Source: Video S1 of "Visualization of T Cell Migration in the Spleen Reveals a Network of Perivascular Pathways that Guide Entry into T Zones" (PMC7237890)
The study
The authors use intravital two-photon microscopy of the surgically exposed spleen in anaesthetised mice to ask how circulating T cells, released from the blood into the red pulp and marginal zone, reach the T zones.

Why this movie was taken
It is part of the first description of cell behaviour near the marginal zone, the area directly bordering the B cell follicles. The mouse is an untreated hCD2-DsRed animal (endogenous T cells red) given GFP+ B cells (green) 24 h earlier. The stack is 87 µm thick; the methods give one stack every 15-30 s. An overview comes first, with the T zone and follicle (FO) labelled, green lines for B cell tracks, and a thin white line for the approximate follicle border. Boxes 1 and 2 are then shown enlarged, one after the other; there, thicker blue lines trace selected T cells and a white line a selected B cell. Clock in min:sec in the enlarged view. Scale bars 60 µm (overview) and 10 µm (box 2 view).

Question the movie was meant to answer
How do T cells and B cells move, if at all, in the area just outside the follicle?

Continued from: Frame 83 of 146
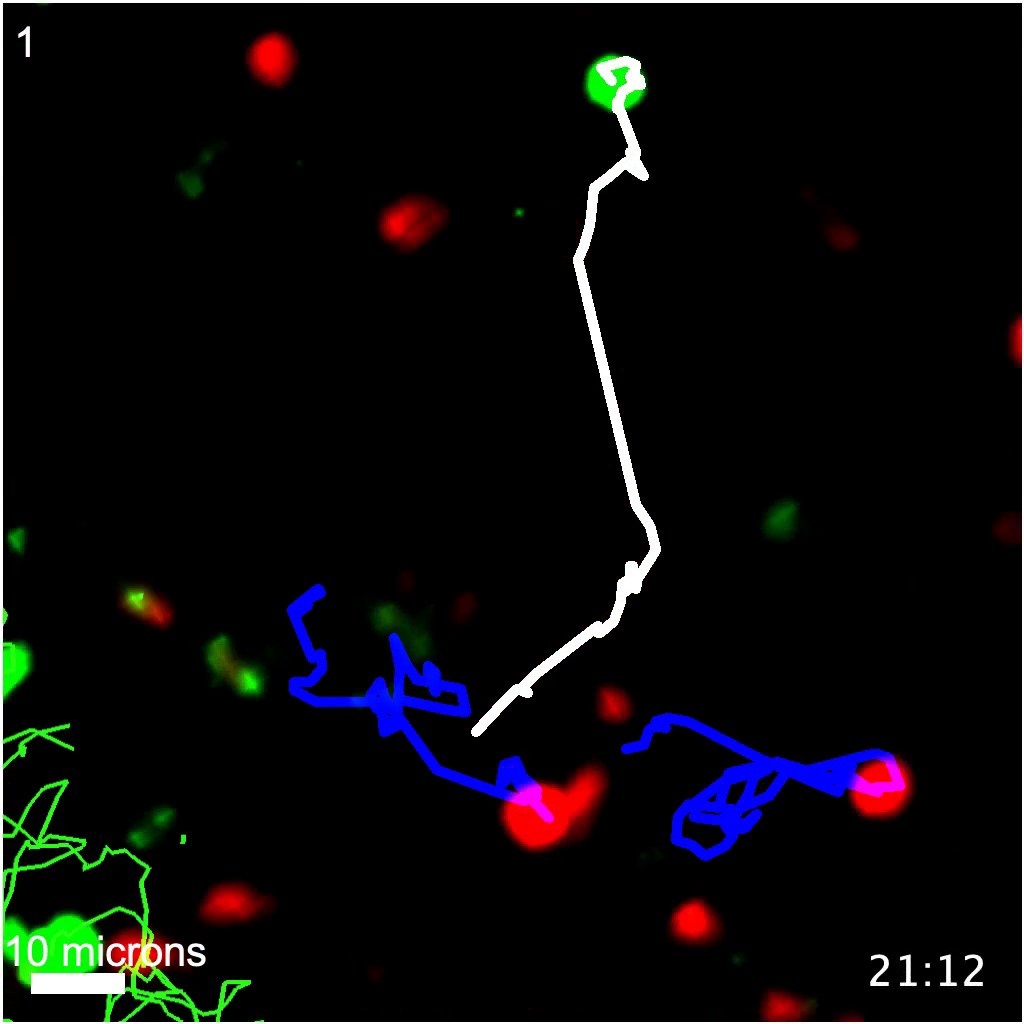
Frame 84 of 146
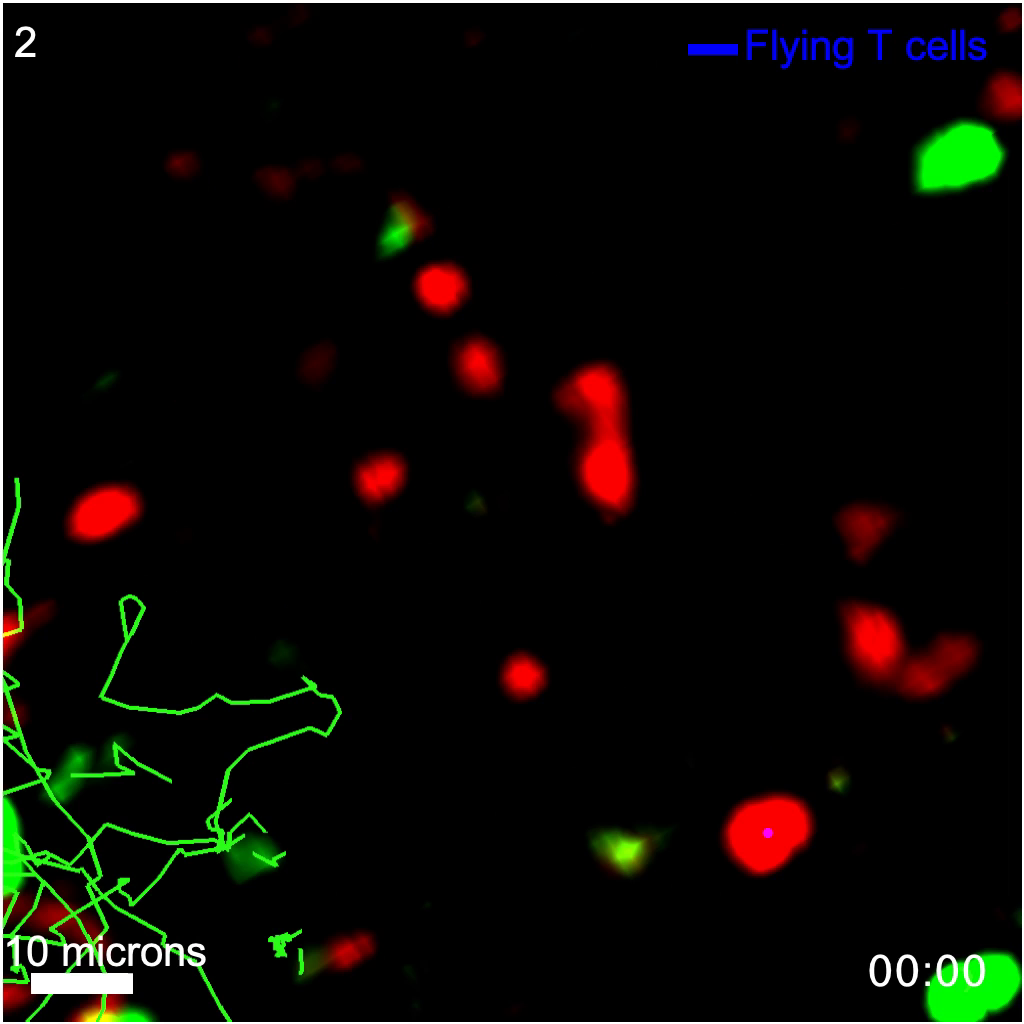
The view moves to box 2 and the clock restarts at 00:00. These are different cells in another area outside the follicle, but both boxes match the overview at 00:00, so this appears to be the same 21 minutes seen a short distance away. The authors label the marked T cell here "flying", implying that blood can carry T cells as well as B cells. If so, the box 1 contrast is not a fixed difference between lineages: a T cell may drift until it attaches, then crawl.

No movement has been shown yet. The marked T cell is compact, about 8 µm across, as a detached lymphocyte might be, but crawling T cells in box 1 also rounded up during pauses. Nearby T cells range from round to stretched; the two-lobed 15 µm profile could be one constricted cell or two overlapping ones. Long jumps or disappearance would support flow, and short connected steps with reversals would support crawling.

Winding B cell tracks again concentrate on the follicle side. One loops out and back with only its tip about 6 µm past the approximate border, suggesting that B cells can explore the margin without leaving.

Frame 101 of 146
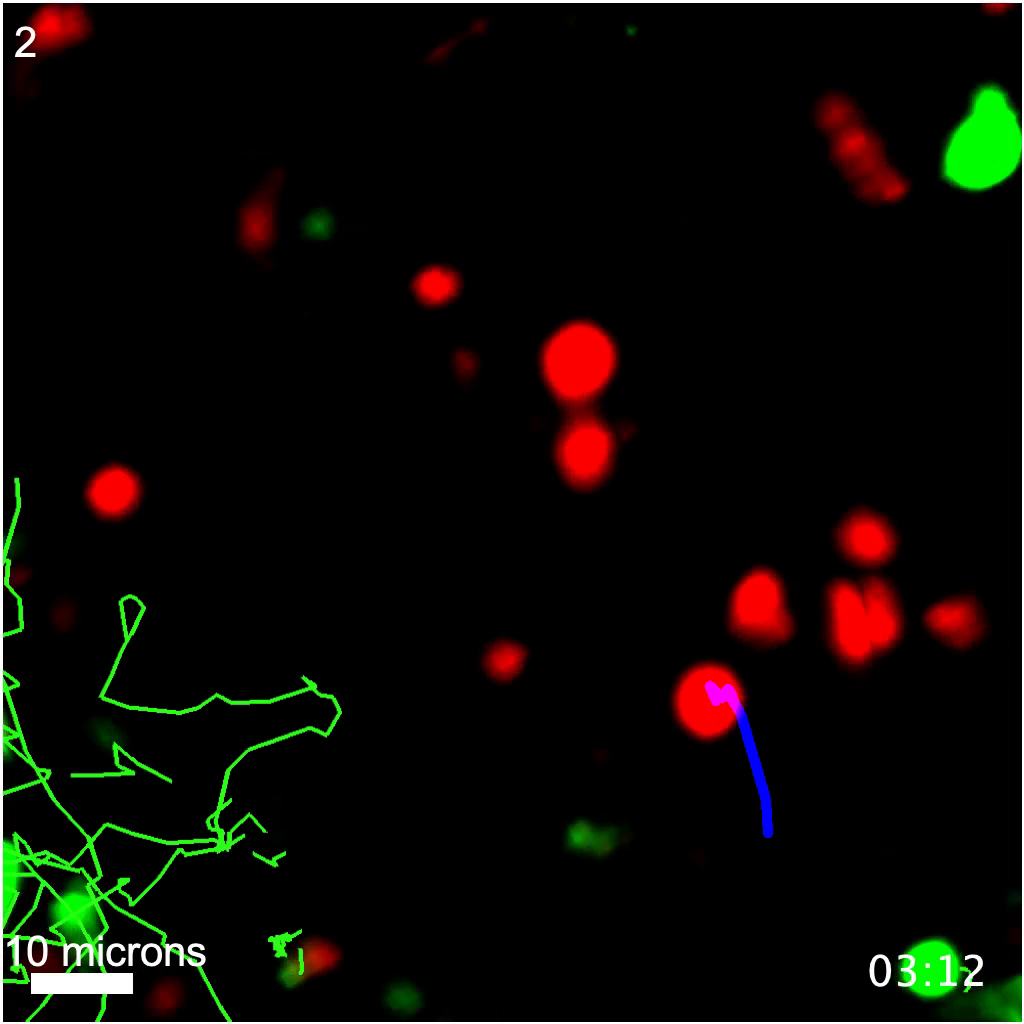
The marked "flying" T cell makes one quick, nearly straight move and then almost stops, as though carried briefly and caught again. It covers about 12 µm by 00:48, most of it in one 24 s step of 8-9 µm, then only a few micrometres by 03:12, wobbling in place. It stays compact and round, which fits passive transport followed by lodging or weak adhesion. At about 21 µm/min that step is fast but within reach of a crawling lymphocyte, so flow is not proven. The move runs roughly alongside the follicle rather than toward it.

Another T cell shows clearer crawling. The two-lobed profile swells at its base at 01:12, and at 02:00 a T cell appears beside it. This cell stretches out by 02:24, then advances in steps of 3-7 µm, reaching the marked cell's neighbourhood by 03:12, about 14 µm from where it appeared. At some 11 µm/min with a changing shape, it is probably pulling itself along.

Several neighbouring T cells stay within 1-3 µm of their positions, so tissue drift cannot explain either run. The two-lobed profile left behind now looks like two rounded T cells joined by a faint bridge, favouring touching or overlapping cells over one constricted cell.

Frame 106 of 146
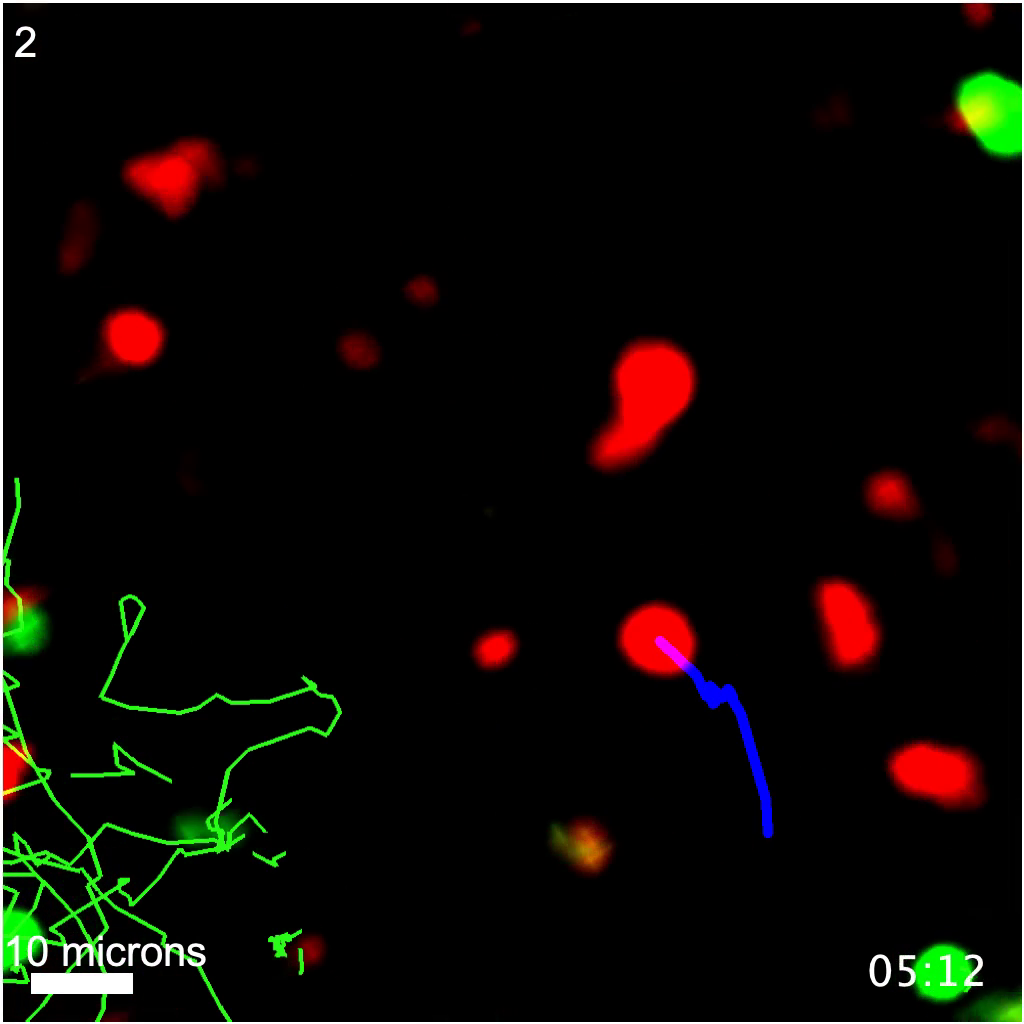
T cells a few cell widths apart now move in opposite directions, so no single current carries them all. The marked "flying" T cell wobbles in place until 04:24, then shifts about 7 µm by 05:12, still round. Its stop-and-restart fits a weakly held cell working loose, but its fastest step, about 12 µm/min, does not exclude crawling.

Beside it, the unmarked T cell that came from the joined pair keeps going, elongating and covering roughly 23 µm in two minutes in connected steps of 3-6 µm. It slips past another T cell that barely moves. From 02:00 to 05:12 it has gone about 37 µm, the longest connected run by an unmarked T cell so far. Such sustained, polarised progress fits active crawling, with actin probably driving the front. Both cells run roughly alongside the follicle rather than into it.

Nearer the follicle, a round T cell seems to jump about 14 µm between 03:36 and 04:00, then nearly stops; flow could explain this, although one cell may have replaced another.

The joined pair separates clearly by 04:00, confirming two cells, before the lower stretches toward and overlaps the other.

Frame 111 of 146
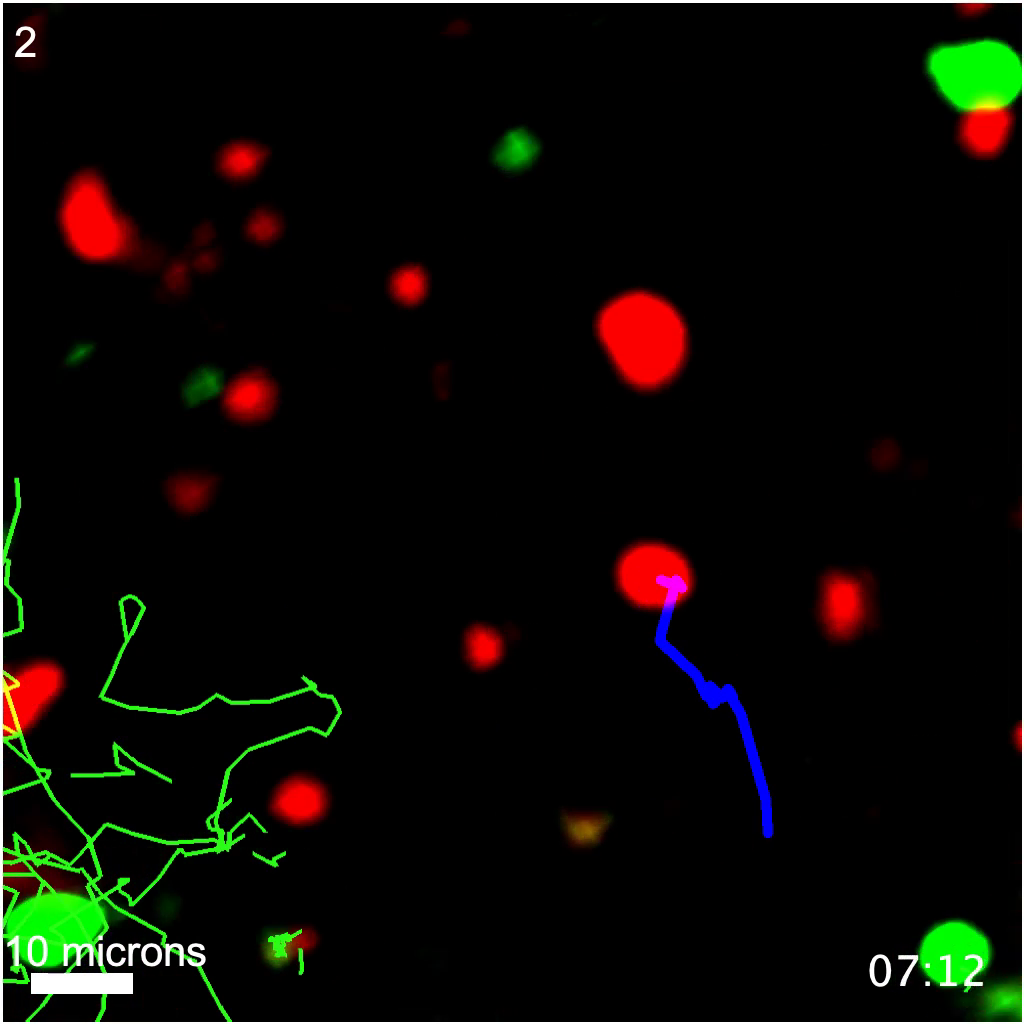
The marked "flying" T cell repeats its hop-and-hold behaviour: it shifts about 4-5 µm between 05:36 and 06:00, then wobbles within 1-3 µm until 07:12. It stays round, so weak adhesion with occasional release is still the likelier reading, but this hop is only about 11 µm/min and cells can crawl that fast.

The crawling T cell that passed it runs about 5 µm further in 24 s, elongated, and leaves the field by about 06:24. Near the far B cell, a T cell seems to jump about 11 µm between 06:24 and 06:48, then stops against it. That speed suggests flow ending in capture, unless one cell replaced another. The B cell changes shape but moves only a few micrometres, so it is probably held.

The overlapping pair loses its tail-like extension and becomes one broad, shape-changing profile, either two cells stacked in depth or one remaining. Another T cell appears by the follicle margin only at 07:12, so its route is unknown.

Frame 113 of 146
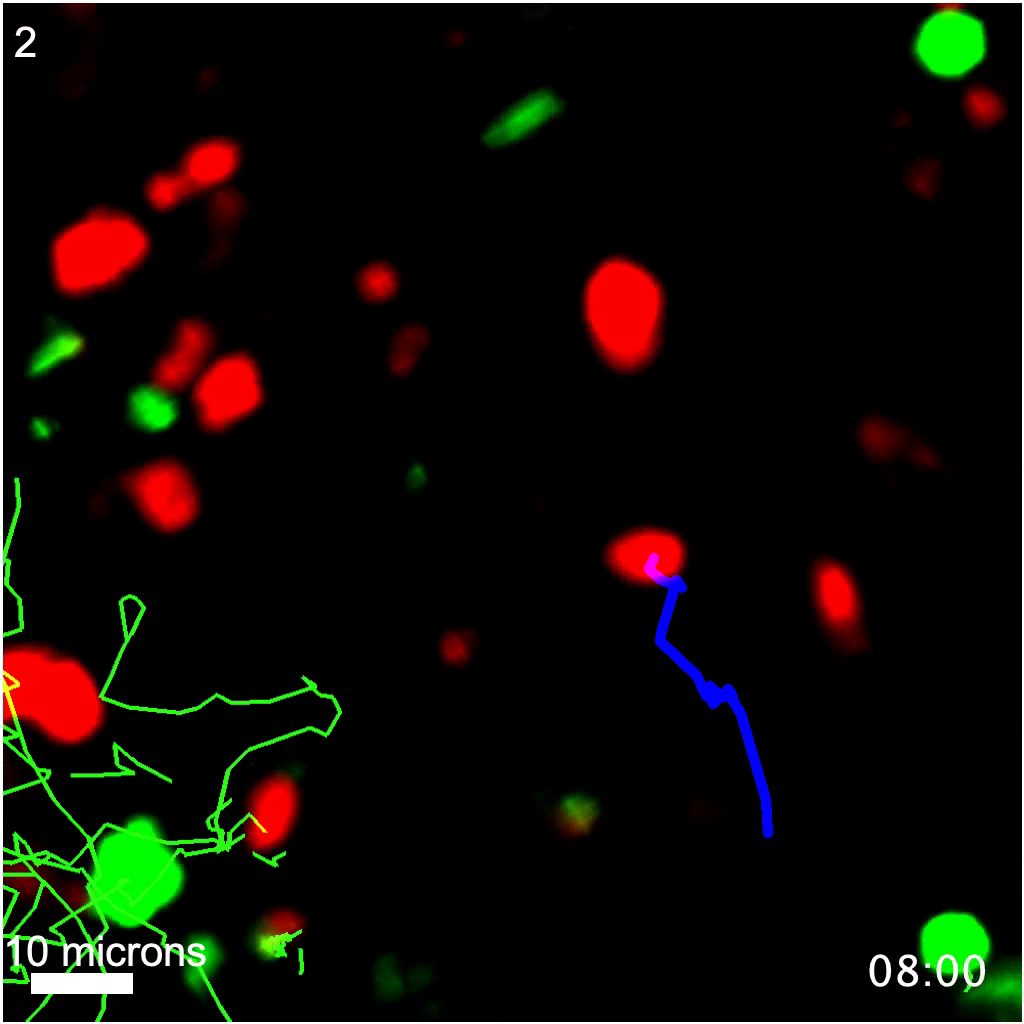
A B cell in the outer follicle crawls about 9-10 µm in 48 s toward the border, still some 20 µm inside it. It first stretches forward, then rounds up around its new position, as expected when a leading edge extends and the rear is pulled in, probably by actin and myosin. This looks like ordinary follicular movement rather than exit.

Just outside the border, T cells become more conspicuous: three or four there at 07:12 become a loose group of seven or eight profiles, with a small B cell, by 08:00. Some may be arriving, but a mixed-signal body also brightens in place among them, so part of the change is probably a shift in imaged depth.

The marked "flying" T cell shifts only about 2 µm, turning angular and then oval. That shape change weakens my earlier use of its roundness as support for passive transport, though it still looks weakly held.

The T cell that stopped against the far B cell separates by 07:36, and the B cell rounds up, so any contact was brief. At the follicle margin, the newly arrived T cell elongates and shifts about 3 µm, suggesting that it is crawling.

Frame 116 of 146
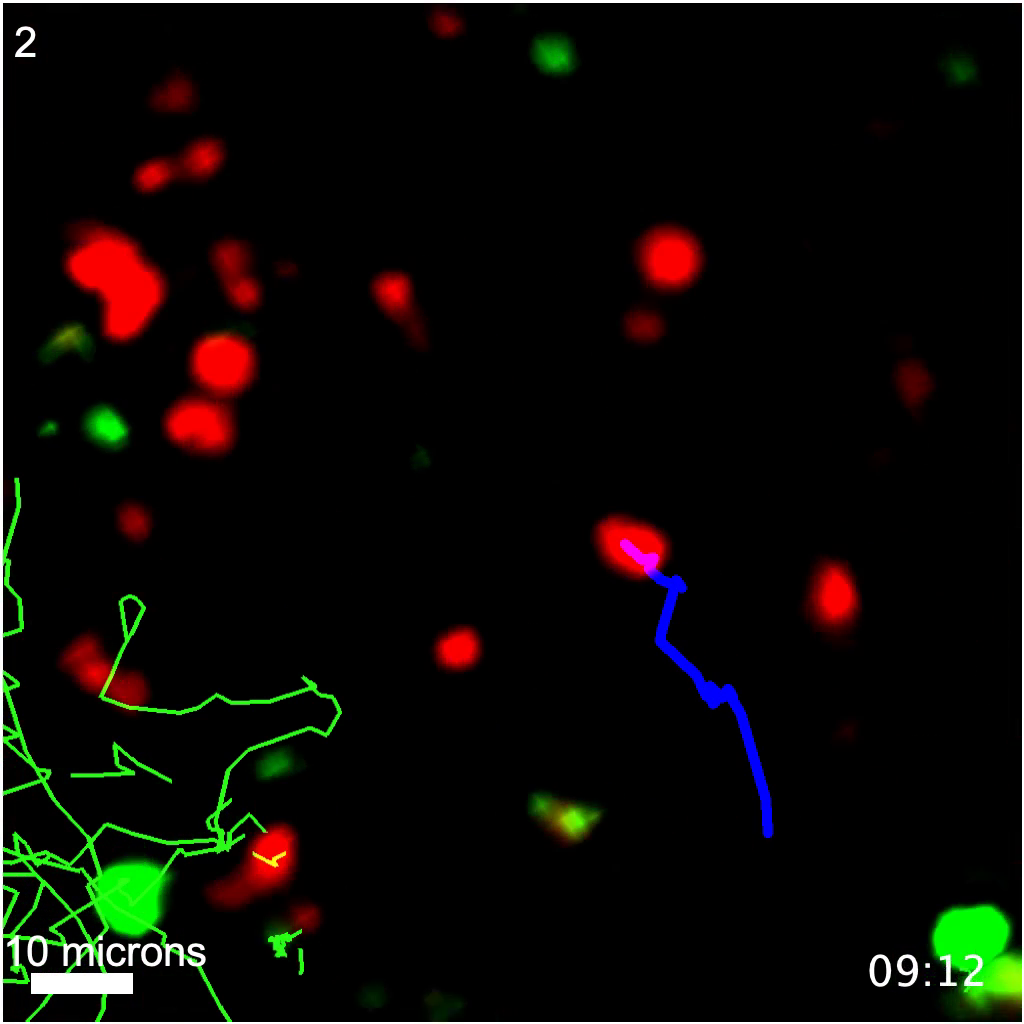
Individual T cells outside the follicle vanish and reappear in place, which points to depth changes as much as to transport. The marked "flying" T cell is absent at 08:24 but back at nearly the same spot by 08:48, then shifts 2-3 µm as an oval. The broad T cell profile near it also halves at 08:24 and recovers, while other T cells stay bright or brighten. A brief, uneven shift in depth is therefore the simplest reading. A second T cell caught at the same site is possible, so this track no longer securely shows one weakly held cell.

Closer to the follicle, T cells look like crawlers. One lingers, brushes a small B cell at 08:48, then moves about 6 µm in 24 s away from the follicle and abuts another T cell. The T cell at the margin stretches out a tail and advances about 4-5 µm along the border.

Outside the follicle, a narrow B cell moves roughly 7 µm in steps of 2-4 µm and rounds up, so slow crawling, or a gentle push, is not unique to T cells. A bright B cell elsewhere dims abruptly at 08:24, suggesting departure by flow or in depth.

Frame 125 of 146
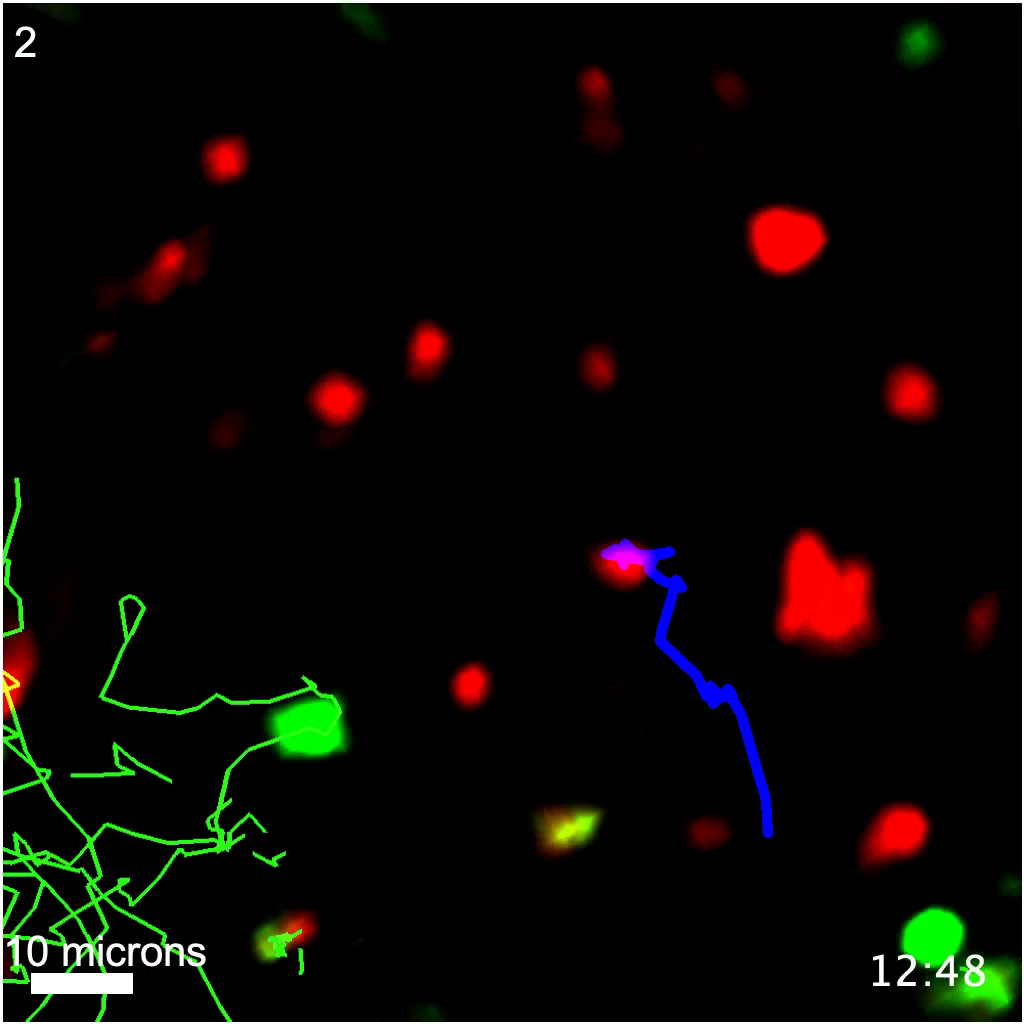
A B cell crawls from inside the follicle to its border as a T cell moves past it the opposite way, so both cell types migrate here and no single current carries them. The B cell hardly moves until 09:36, then covers about 7 µm, elongates, and finally advances another 9 µm, ending about 24 µm from where it sat at 09:12. It starts roughly 20 µm inside the approximate border and by 12:48 lies on it or just outside. Its route follows a looping pre-drawn track, which is probably its own path drawn in advance.

The T cell stretches beside it by 09:36, slips along its follicle side by 10:24, then dims and is lost after 11:36. It moves from just inside the border at 08:00 to about 19 µm inside at 11:12. This could be inward migration into the follicle, but cells at other depths overlie each other, so entry is not shown.

The marked "flying" T cell shifts about 4 µm and returns, then dims. Such back-and-forth fits tethering or local probing, not sustained flow. Farther out, a rounded T cell glides about 9 µm in 96 s, then nearly stops, so round shape does not mean immobile. A broad, two-peaked profile at 12:48 is probably two overlapping T cells.

